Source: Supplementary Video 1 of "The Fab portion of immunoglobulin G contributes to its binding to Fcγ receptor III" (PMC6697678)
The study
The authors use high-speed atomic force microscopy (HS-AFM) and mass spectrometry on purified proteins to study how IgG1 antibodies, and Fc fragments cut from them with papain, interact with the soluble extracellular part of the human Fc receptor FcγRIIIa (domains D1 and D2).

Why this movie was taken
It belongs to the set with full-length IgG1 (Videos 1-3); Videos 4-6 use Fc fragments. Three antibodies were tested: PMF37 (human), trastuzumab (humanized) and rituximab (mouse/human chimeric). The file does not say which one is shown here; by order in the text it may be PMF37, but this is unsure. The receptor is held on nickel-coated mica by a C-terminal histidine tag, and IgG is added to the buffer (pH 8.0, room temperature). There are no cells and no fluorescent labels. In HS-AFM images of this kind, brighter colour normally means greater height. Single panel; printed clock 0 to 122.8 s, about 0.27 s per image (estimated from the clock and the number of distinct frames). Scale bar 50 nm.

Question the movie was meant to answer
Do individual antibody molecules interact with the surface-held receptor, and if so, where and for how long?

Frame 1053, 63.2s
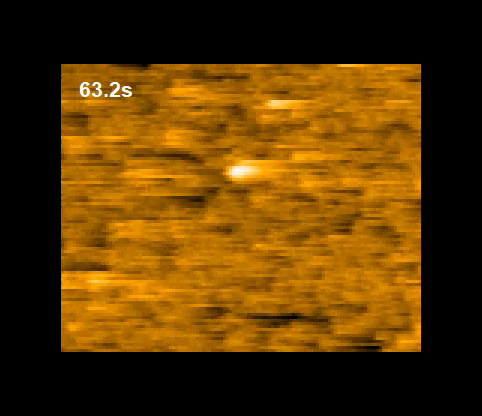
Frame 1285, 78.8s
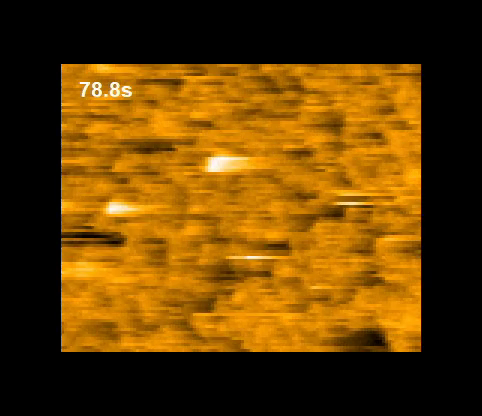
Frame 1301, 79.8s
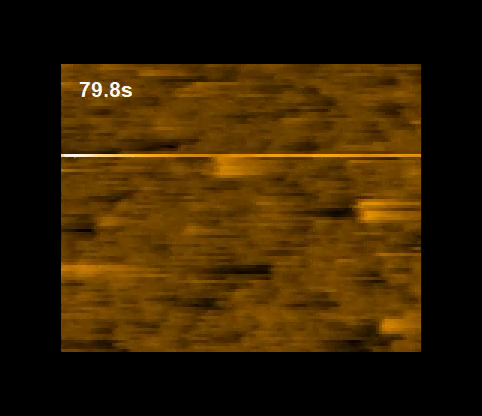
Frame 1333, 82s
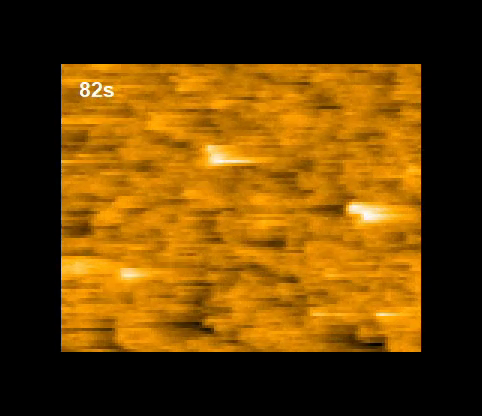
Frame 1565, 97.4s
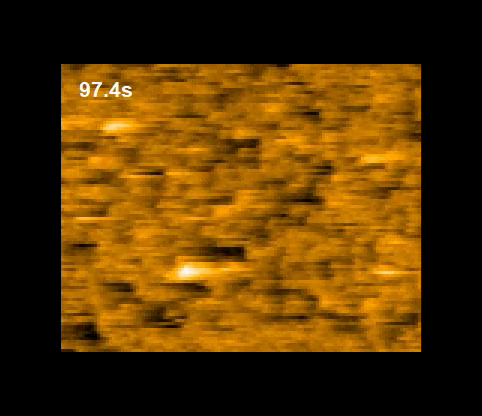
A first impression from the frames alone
Stays fall into brief visits and holds of 10 s or more, possibly two binding modes of full-length IgG. Seen: some protrusions last one scan to about 3 s, while several recur nearly scan by scan for 13-20 s in the same layer. Established: one Fc engages one FcγRIIIa asymmetrically, and such contacts are usually weak to moderate. Inference: the long holds could have an added contact, such as a Fab arm touching the same or a neighbouring receptor, and the brief visits could be single-site contacts. Glycoform mixture, receptor clusters, quick rebinding or one broad exponential could also produce the spread. There are too few events here to show two populations.

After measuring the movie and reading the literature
Long antibody stays also occur without Fab
In films of single antibodies landing on a layer of their receptor, most stays are brief and a few last over ten seconds, but such long stays also appear in two of three films of antibodies with their arms cut off, so an extra arm contact is not needed to explain them, although what holds them is untested.

Three controls the claim needs do not exist: a receptor-only movie, nickel-mica without receptor, and raw heights. What holds any single long stay is therefore untested.

The movie shows rituximab on a dense layer of FcγRIIIa, by its own title card. The observation holds. Most protrusions are brief: of 105 tracks, 37 appear in one scan and 3 pass 10 s, and shuffling the scans removes every track over 3 s. Of the four named sites, three carry a protrusion for over 10 s without a break of more than 1 s; the central one reaches 9.9 s and then returns with gaps to 82 s. Both edge holds may be clipped by the border.

The proposed meaning was a second binding mode, perhaps with a Fab arm adding a contact. The first reader named a refuting test: Fc alone giving equally long stays. Two of three Fc movies show them, 9 of 309 Fc tracks over 10 s, the longest about 75 s. For rituximab the share is alike in IgG and Fc (3 of 77, 5 of 155); for PMF37 only Fc has them (0 of 69, 4 of 87). Trastuzumab goes against this reading: 15 of 78 for IgG, none of 67 for Fc, which makes the pooled IgG share higher (18 of 224). With one movie per protein, Fab cannot be separated from surface or preparation. So Fab is not required for a long stay, but a Fab effect on how often they occur is not excluded. Sticking, rebinding or contact with several crowded receptors would explain the tail (inference).

The source paper covers much of the rest. It reports mean dwells near 1 s for IgG and 0.31-0.35 s for Fc, and concludes that Fab contacts receptor D1. Its rituximab histogram already plots a tail to about 12 s. Read by eye, about 73 of 1135 stays are 5 s or longer, where the printed mean predicts about 4; two exponentials (0.73 and 3.1 s) fit much better. That supports stays that are not one exponential, not two modes: mixed glycoforms or surroundings would do the same, and 3 s does not describe the 10-s holds.

One discrepancy remains. The rituximab-Fc histogram stops near 4 s, while its movie shows longer spots. The Methods give no rule for leaving spots out; they may have been treated as stuck protein, or been too rare to show.

Verdict: the observation is real, the tail is plotted in the paper, the Fab idea is the paper's own, and the long holds cannot be assigned to Fab on these movies.

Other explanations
1. A second, Fab-assisted mode explains the 10-s holds (about 15%). For: the trastuzumab pair above; the paper's mean dwells (about 1 s IgG, 0.31-0.35 s Fc) and HDX protection in Fab and receptor D1; the rituximab histogram far exceeds its printed mean (about 73 stays of 5 s or more read, 4.4 expected; two-exponential fit 0.73 and 3.1 s, dAIC 140). Against: two of three Fc movies hold stays as long; the slow time fitted is about 3 s, not over 10 s. Fab may well lengthen the 1-5 s stays.
2. One broad distribution from glycoform mixture, receptor orientation or crowding (about 15%). Predicts non-exponential stays without two modes; not separable here.
3. Tip, noise or contrast artefact (about 5%). Against: sites follow the layer within about 7 nm and vanish on shuffling in the main movie. Automatic contrast and streaks do affect one-scan events, so the brief class may include noise.
4. A receptor clump rather than antibody, included in the best reading: abrupt arrival at about 62-63 s and 102 s argues against a fixed clump; only a receptor-only movie could exclude it.

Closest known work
PMC6697678, the source, is the only paper opened and the nearest. Same: brief stays with a plotted tail, and a Fab contact as explanation. Left over: no two-population test there, and no comment on long Fc holds visible in Videos 4 and 6.
Not opened, search openings only: PMC13261076 (glycoengineering enhances force-resistant IgG-FcγR interactions with minimal change in equilibrium affinity); PMC9524020 (receptor N-glycosylation and IgG1-FcγRIIIa, bears on the glycoform rival); PMC11245854 (HS-AFM of C1q with antibody CL domains, same method, other partner).

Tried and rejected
Dark-feature tracks as a noise control: layer gaps persist, so they are no clean null. Scan-order shuffle: clean for the main movie; trastuzumab IgG keeps 15 tracks over 10 s after shuffling and the two Fc movies with long stays keep 1 each. The first tracker cut the central hold in two; drift correction did not join it. The figure file was not found on disk, so Fig. 2 bars were read by eye and the fits to them are approximate. In the rituximab-Fc histogram, two exponentials do not help once the first bin is left out (dAIC -4), and PMF37 IgG gives only 4.6. Three searches for a published two-class dwell found none in titles and abstracts.

